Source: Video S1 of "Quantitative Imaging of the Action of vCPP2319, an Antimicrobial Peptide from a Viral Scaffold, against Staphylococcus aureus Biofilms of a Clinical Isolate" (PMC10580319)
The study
The authors grow biofilms for 24 h from a S. aureus strain isolated from a diabetic foot infection, and use imaging to test how a cationic peptide (vCPP2319) and a matrix-degrading enzyme (α-amylase), alone or in sequence, act on the bacteria and the surrounding matrix.

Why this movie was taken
It is the untreated control for the treated biofilms, with the same washes and total incubation time. Single panel, overlay of two channels: SYTO 9 (green) stains nucleic acid in all bacteria; the lectin WGA Alexa Fluor 633 (red) binds sialic acid and N-acetylglucosamine residues of the matrix. Sequential confocal xy micrographs, 63× oil objective; still images in the paper are from 2 µm above the glass, probably the same here. 15 frames; frame interval and scale are not given.

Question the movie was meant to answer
How are the bacteria and the stained matrix arranged in an untreated biofilm, and what, if anything, changes from frame to frame?

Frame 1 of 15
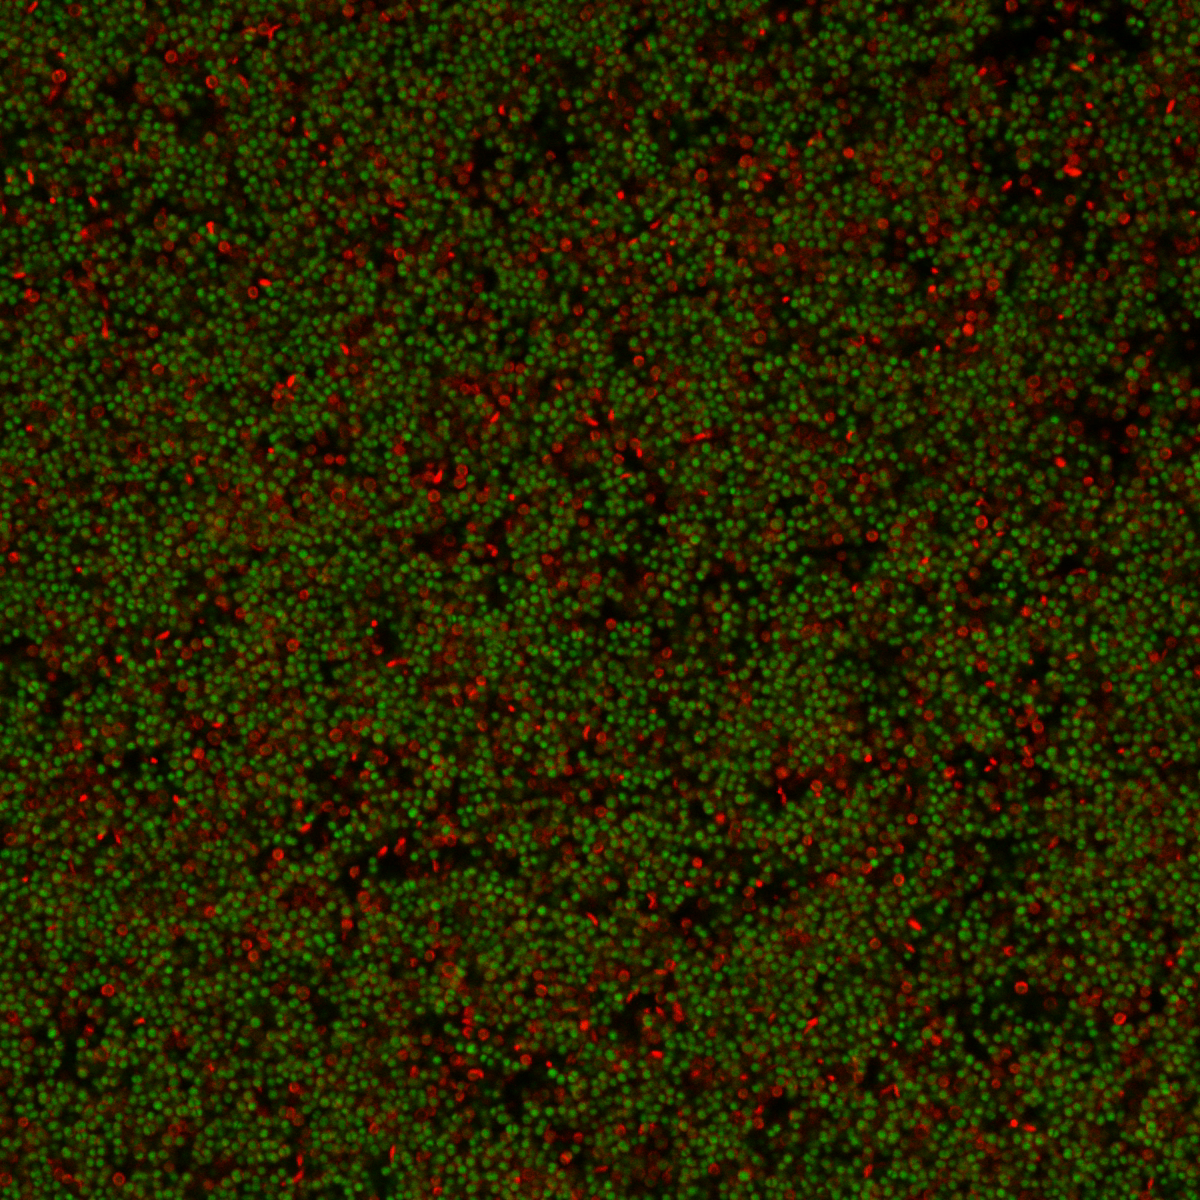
This is a 24 h biofilm of *Staphylococcus aureus*, a community of spherical cells that divide in alternating planes and stay together in clusters, held by a matrix they secrete or release. From other work, that matrix contains proteins, DNA from lysed cells and, in many strains, poly-N-acetylglucosamine (PNAG). SYTO 9 reports nucleic acid inside the cocci. WGA reports N-acetylglucosamine, which occurs in PNAG but also in peptidoglycan and wall teichoic acids, so it can mark cell walls as well as matrix. No peptide or amylase is present; this control asks how stable the community is by itself.

The biofilm is mature and crowded: SYTO 9-filled cocci pack almost shoulder to shoulder across the plane, broken by small, irregular gaps that may be fluid-filled or hold matrix that neither dye binds. WGA does not form a continuous sheet. It gives a faint haze between cells, plus scattered bright rings the size of a coccus and short rods or arcs. Many rings enclose little SYTO 9 signal, so they are probably wall shells of cells that have lost their nucleic acid, and the rods may be wall fragments or septa seen edge-on. Uneven access of the large lectin could also contribute. A single frame cannot show growth or movement.

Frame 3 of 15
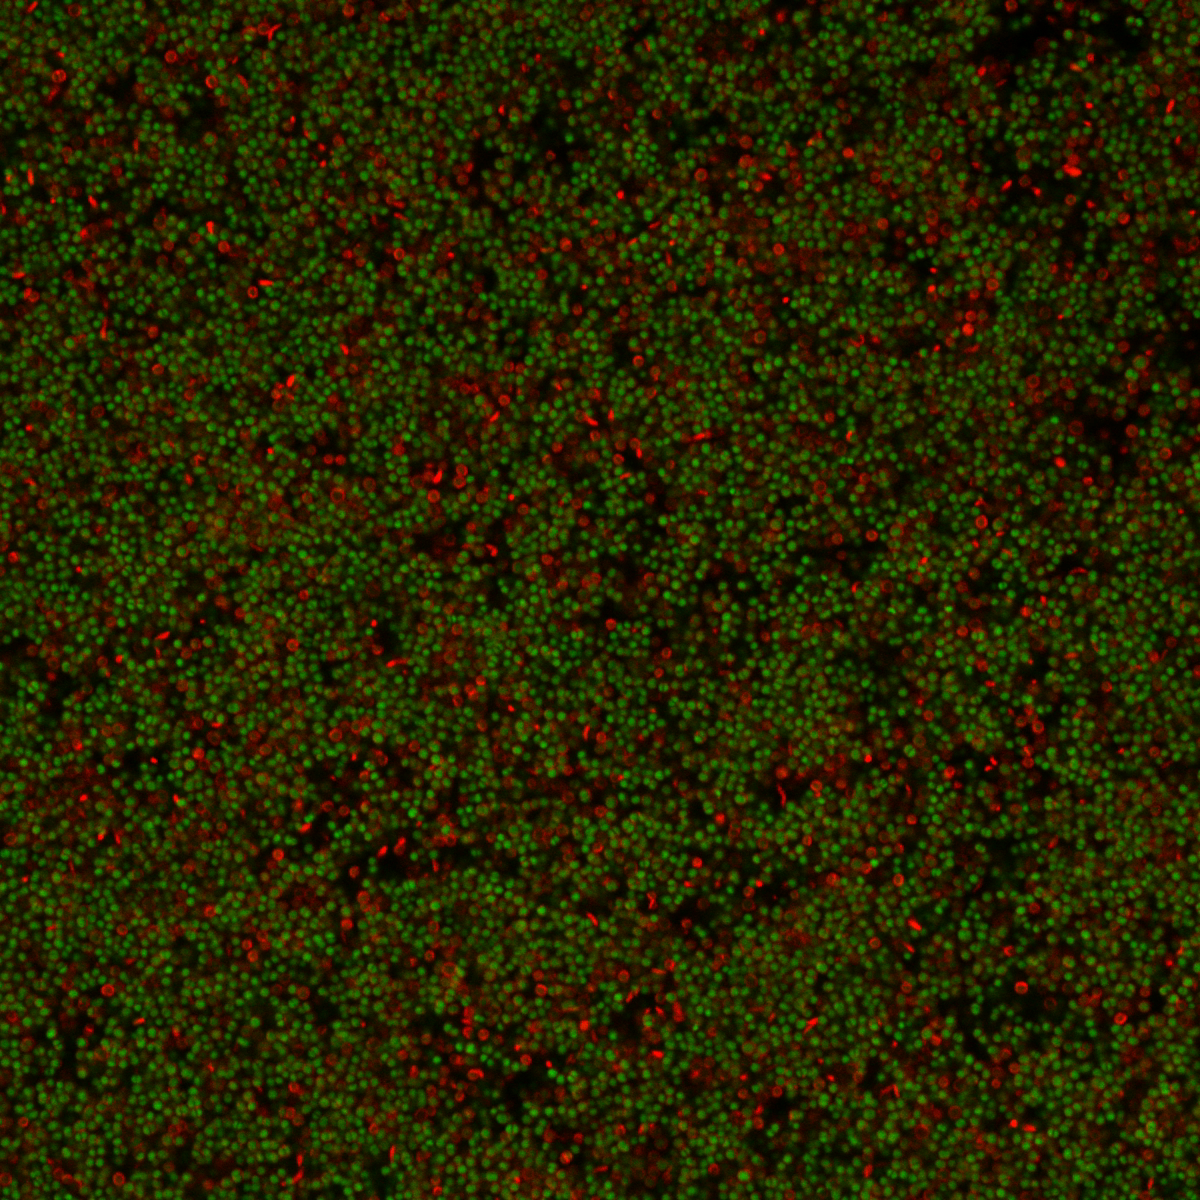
The biofilm keeps its framework: over these three frames nearly every coccus, WGA-bright ring and cell-free gap can be matched one by one, with no visible division or detachment. *S. aureus* cannot swim, but a coccus about 1 µm wide that was loose in fluid would jiggle by Brownian motion and change neighbours. Cells bordering the gaps keep their places too, so crowding alone is probably not what holds them; adhesion and matrix between cells likely contribute.

Two small exceptions sit together at one gap. A curved WGA-labelled fragment reaching into it changes its bend from frame to frame while its lower end stays put beside a coccus, so it is probably a tethered, flexible piece of wall or matrix. A coccus at the gap's edge loses about 40% of its SYTO 9 signal by frame 3 while its neighbours keep theirs. It may be losing nucleic acid or dye, though one cell at an open edge could also have sunk below the optical section. Without a known frame interval, the absence of division cannot tell us whether the cells are dormant or simply watched too briefly.

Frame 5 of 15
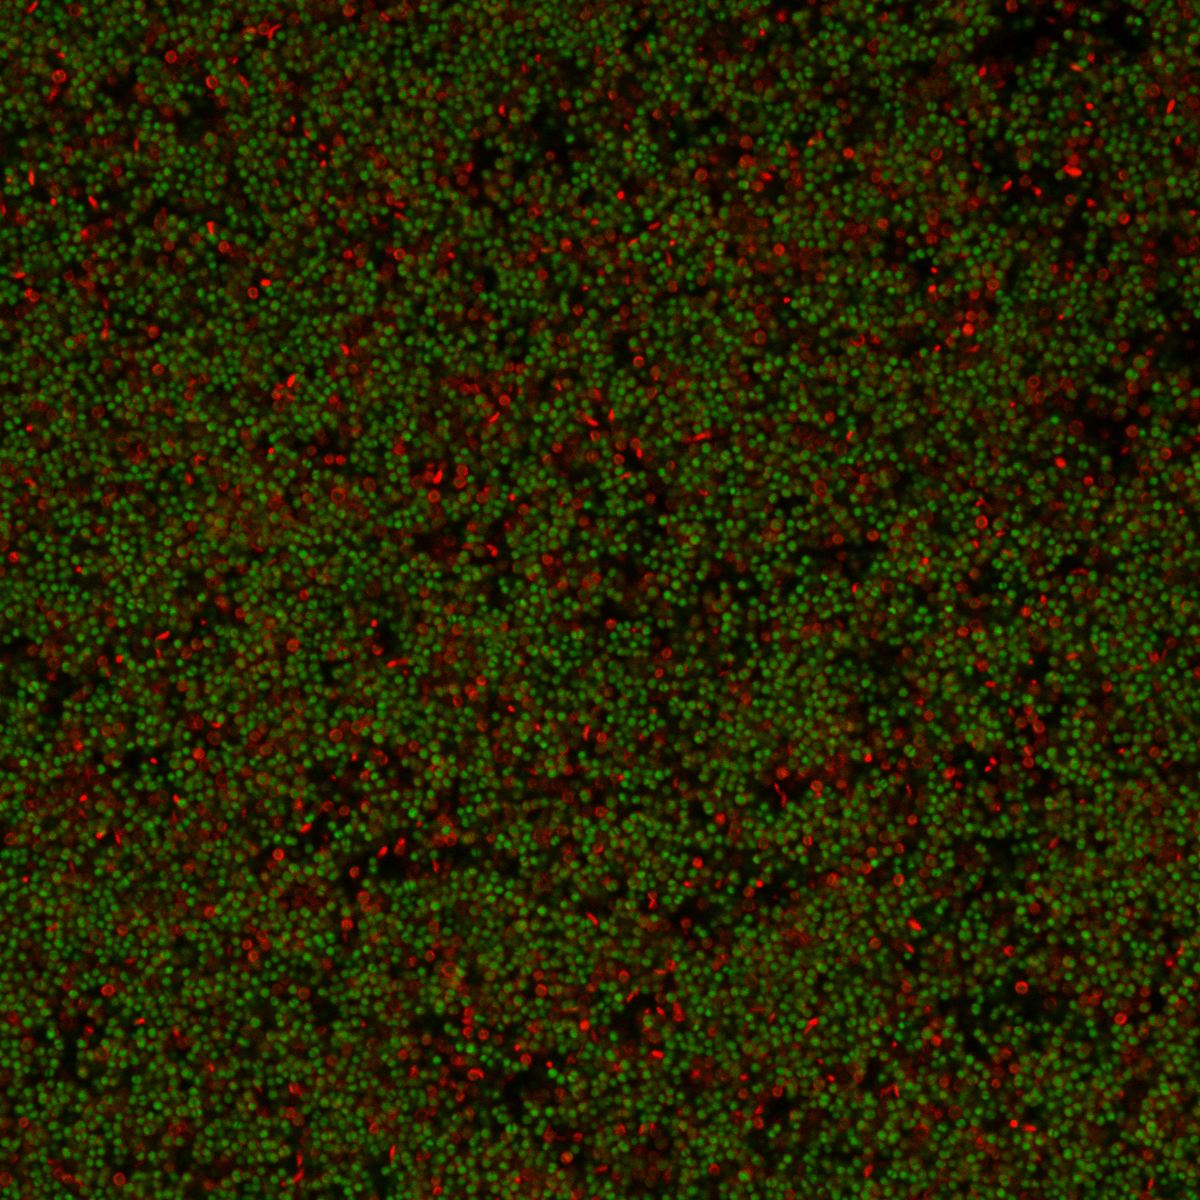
A few scattered cocci are now losing their SYTO 9 signal, while the framework around them holds. In the clearest case a coccus has dimmed by over 40% since frame 1, in the same place and with its neighbours still bright. That selectivity argues against bleaching or a focus shift across the field, so this cell is probably losing nucleic acid or dye through a damaged envelope. In other work, killed but intact *S. aureus* stain with SYTO 9 about as strongly as live ones (PMC7494787), so fading suggests lost contents more than death alone. Spontaneous lysis and damage from the repeated laser scan both remain possible. Almost all other cells keep their signal, so there is no widespread lysis.

The curved WGA-labelled fragment beside the gap stretches out, from about two cell spacings long to about two and a half by frame 5, its lower end still fixed. In another gap a WGA-bright particle shows in frame 4 only, so loose or tethered pieces can swing through the plane between scans. The gaps neither fill nor visibly widen.

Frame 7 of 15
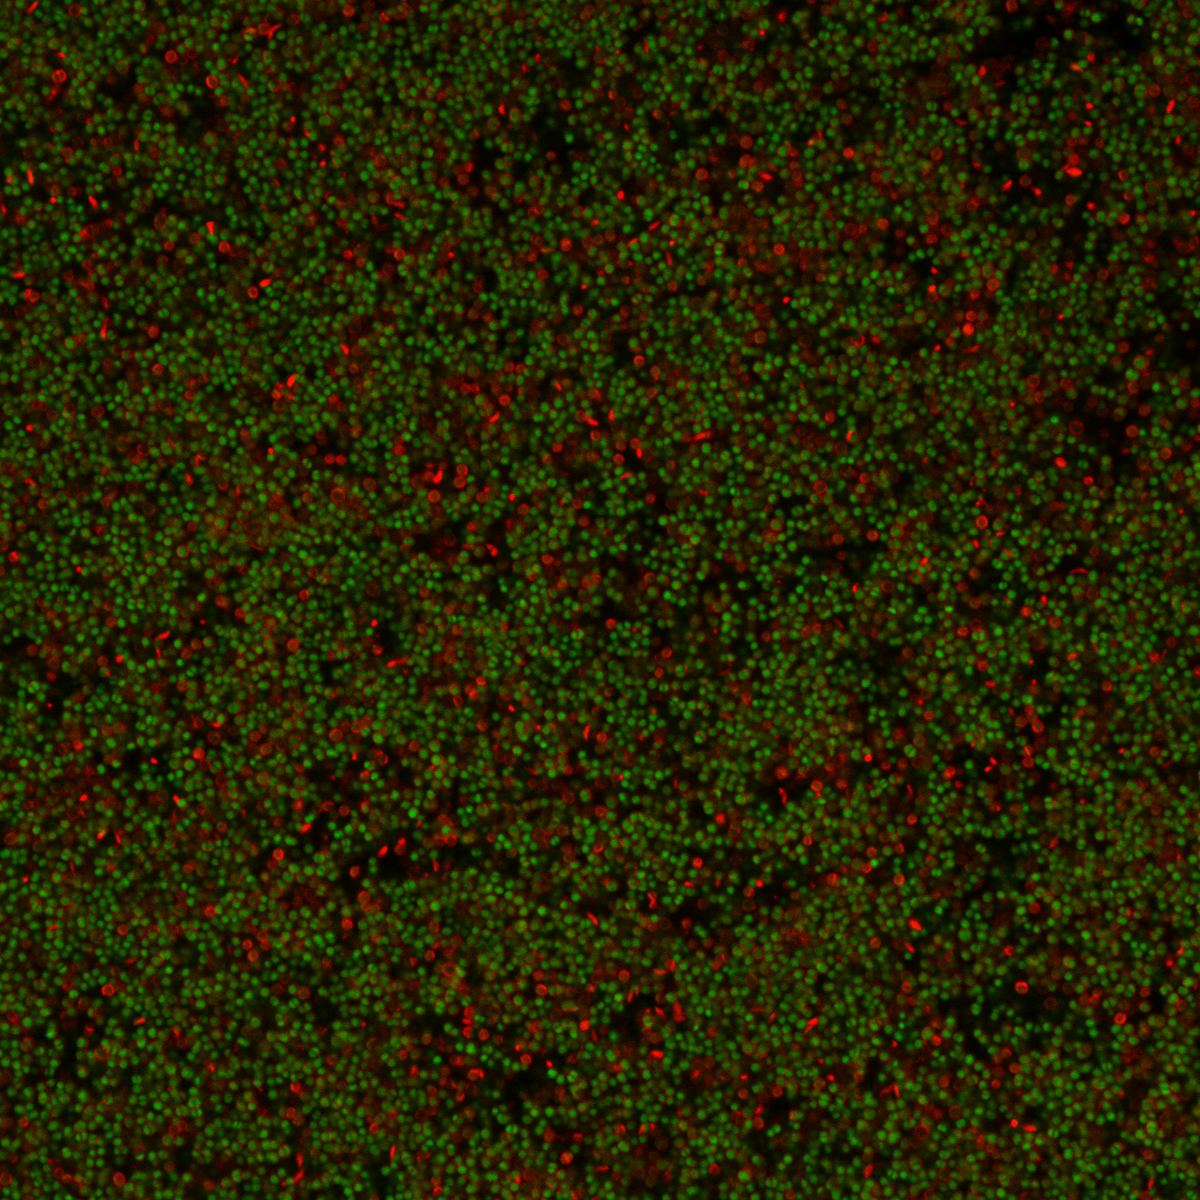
More single cocci fade, each on its own schedule: of about 3,500 bright cells followed, 5 have now lost over a third of their SYTO 9 signal, up from 1 at frame 5. They are scattered among bright neighbours, and the signal of the typical cell is unchanged. The WGA signal at such cells shows no matching collapse, so the wall probably stays while nucleic acid or dye leaves. I see no coccus dividing or leaving.

The curved WGA-labelled fragment, long and bent through frame 6, pulls in sharply in frame 7 to about 60% of its frame 5 length, while the ring beside it keeps its size and place. Because the neighbours do not change with it, a focus shift across the field is a weak explanation. Its lower end stays fixed, so the free end has probably folded or tilted out of the optical section. In another part of the field a broad WGA-labelled rod beside a small gap tilts by roughly 20° between frames 6 and 7. Looseness is thus found in several remnants facing open space, with no sign that the cell community is dispersing.

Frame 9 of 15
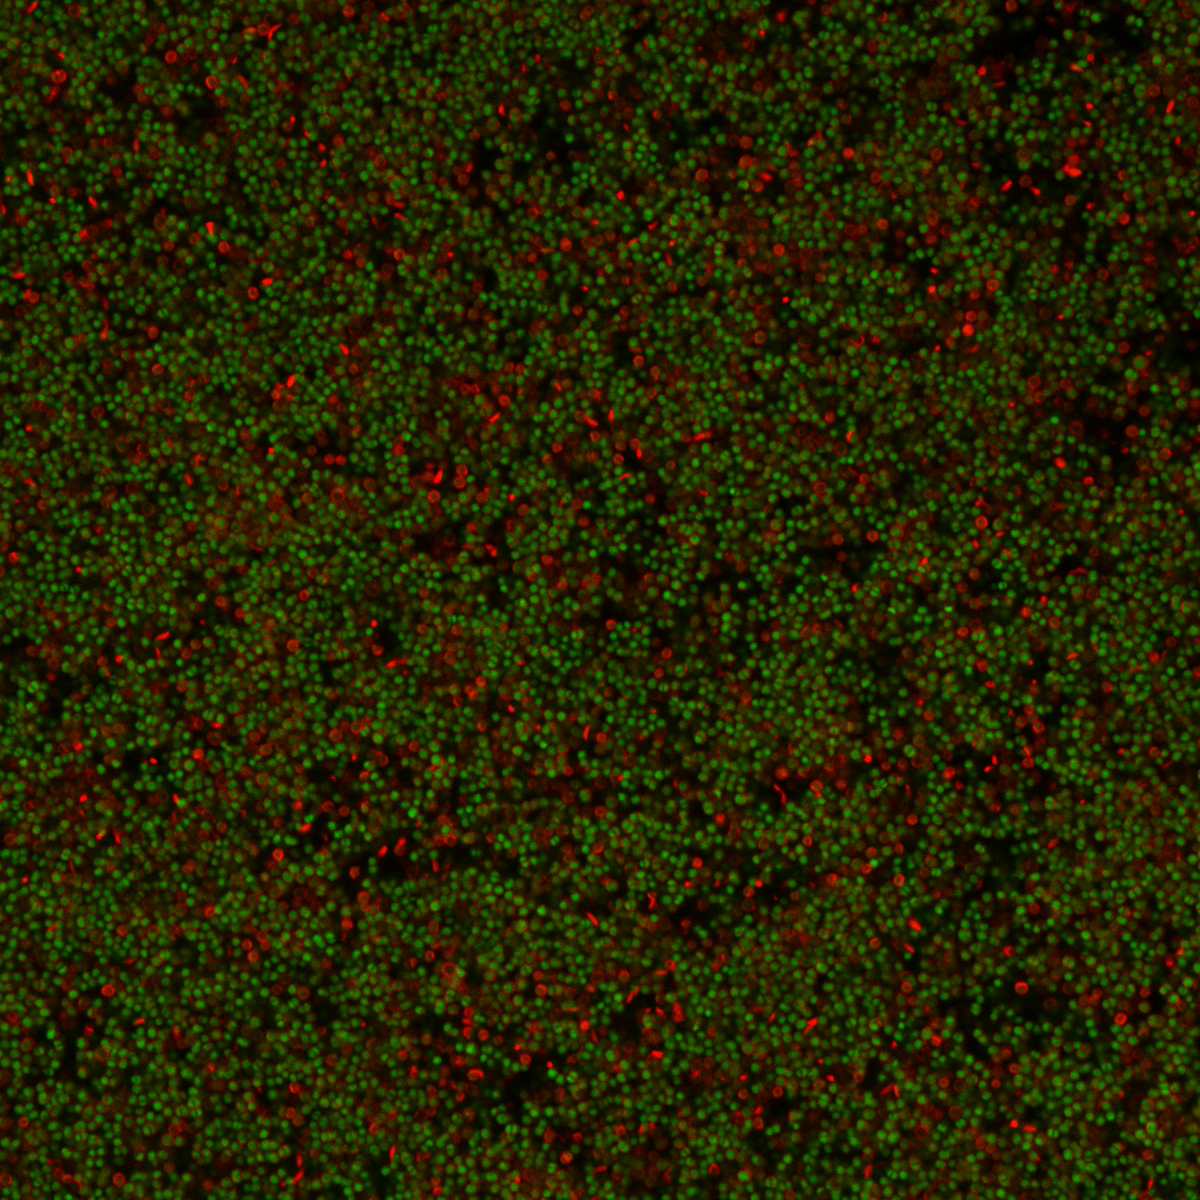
The WGA-labelled fragment beside the cell-free gap behaves like a flexible piece of wall or matrix held at one point. It is still short in frame 8, then regains its longer, bent outline by frame 9, with its lower end in place. That recovery argues against the fragment being degraded in frame 7 and fits passive bending in the fluid of the gap, probably driven by thermal motion. The broad rod elsewhere also swings back towards its earlier angle, and a stubby rod in another gap becomes steeper. Even a cell can slip: one bright coccus shifts by about a fifth of a cell spacing between frames 8 and 9, then holds its new place, while the cells beside it barely move.

Nearly all other cocci stay locked in position, but the slow fading of individuals continues. By frame 9, 14 of about 3,500 bright cells have lost over a third of their SYTO 9 signal. Each dims over several frames without leaving its place, more like a gradual leak or breakdown of contents than a sudden burst. I see no division or detachment.

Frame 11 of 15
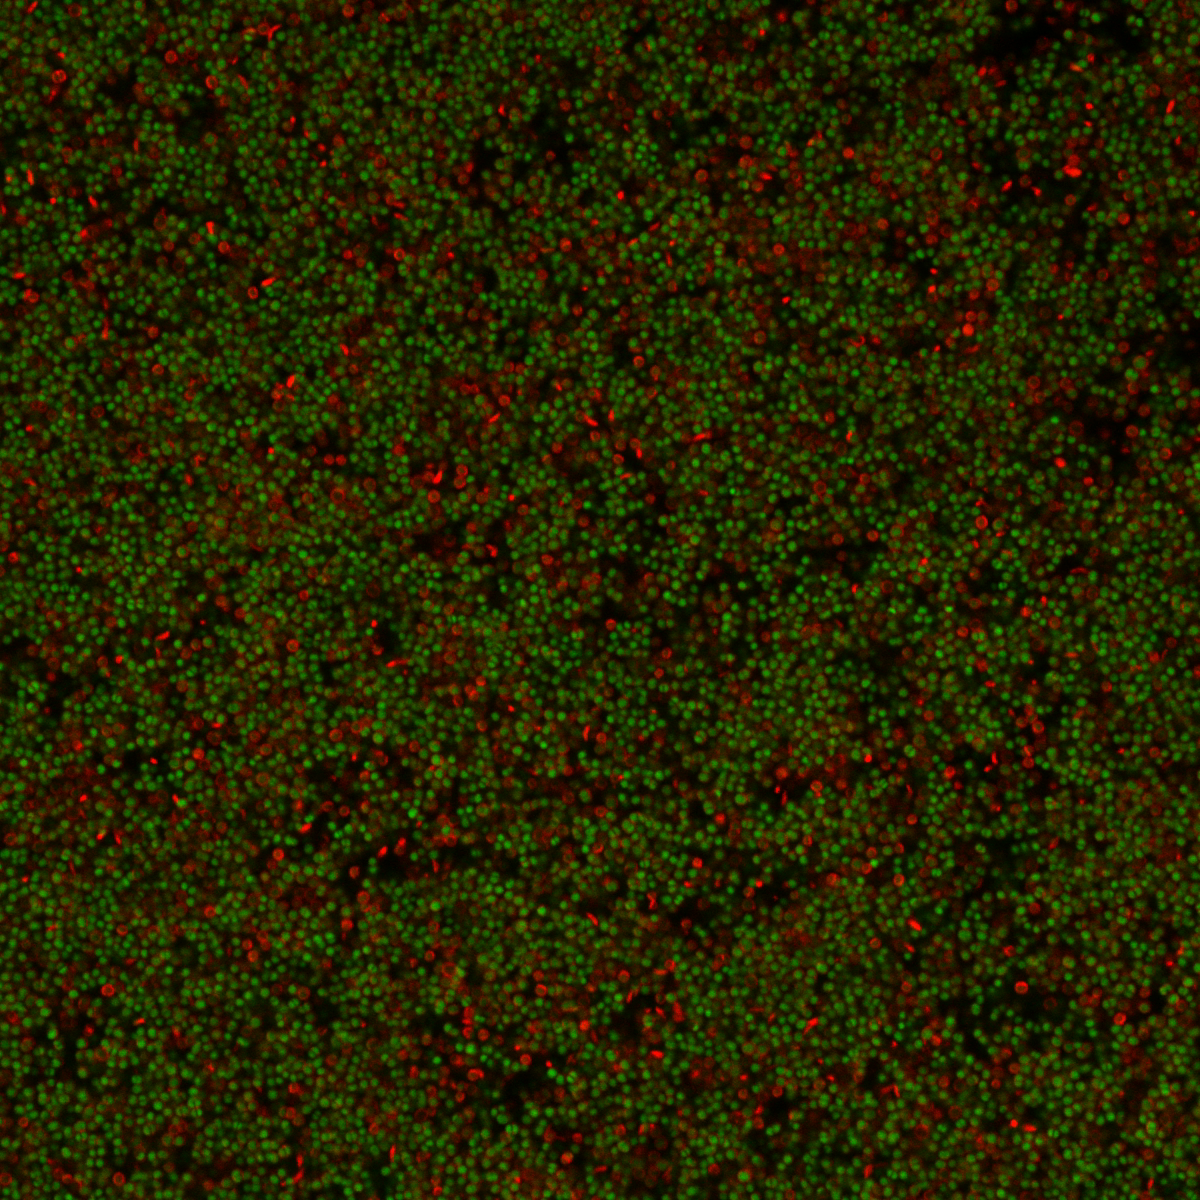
The same WGA-labelled fragment beside the cell-free gap changes shape again. It is still long and bent in frame 10, but by frame 11 it appears as a small spot next to a short rod, in the same place. Having shortened in frame 7 and recovered by frame 9, it is more likely flexing back and forth than being cut. Its middle may have tilted out of the optical section, and movement during the line-by-line scan could also make one piece look like two. A real break cannot be excluded until a continuous form returns. Two other remnants move with it in time: the broad rod tilts by nearly 30° from frame 10 to 11, and the stubby rod stands up longer and steeper.

Cells continue to lose SYTO 9 one by one, now about 20 of 3,500 by the same measure. Among them, two touching cocci, possibly sisters, dim together by about 40% from the start while cells nearby stay bright. Neither cell leaves its place, and I see no division or detachment. The untreated community therefore stays held together, but both flicker of WGA-labelled remnants and single-cell SYTO 9 loss belong to the baseline when reading the treated biofilms.

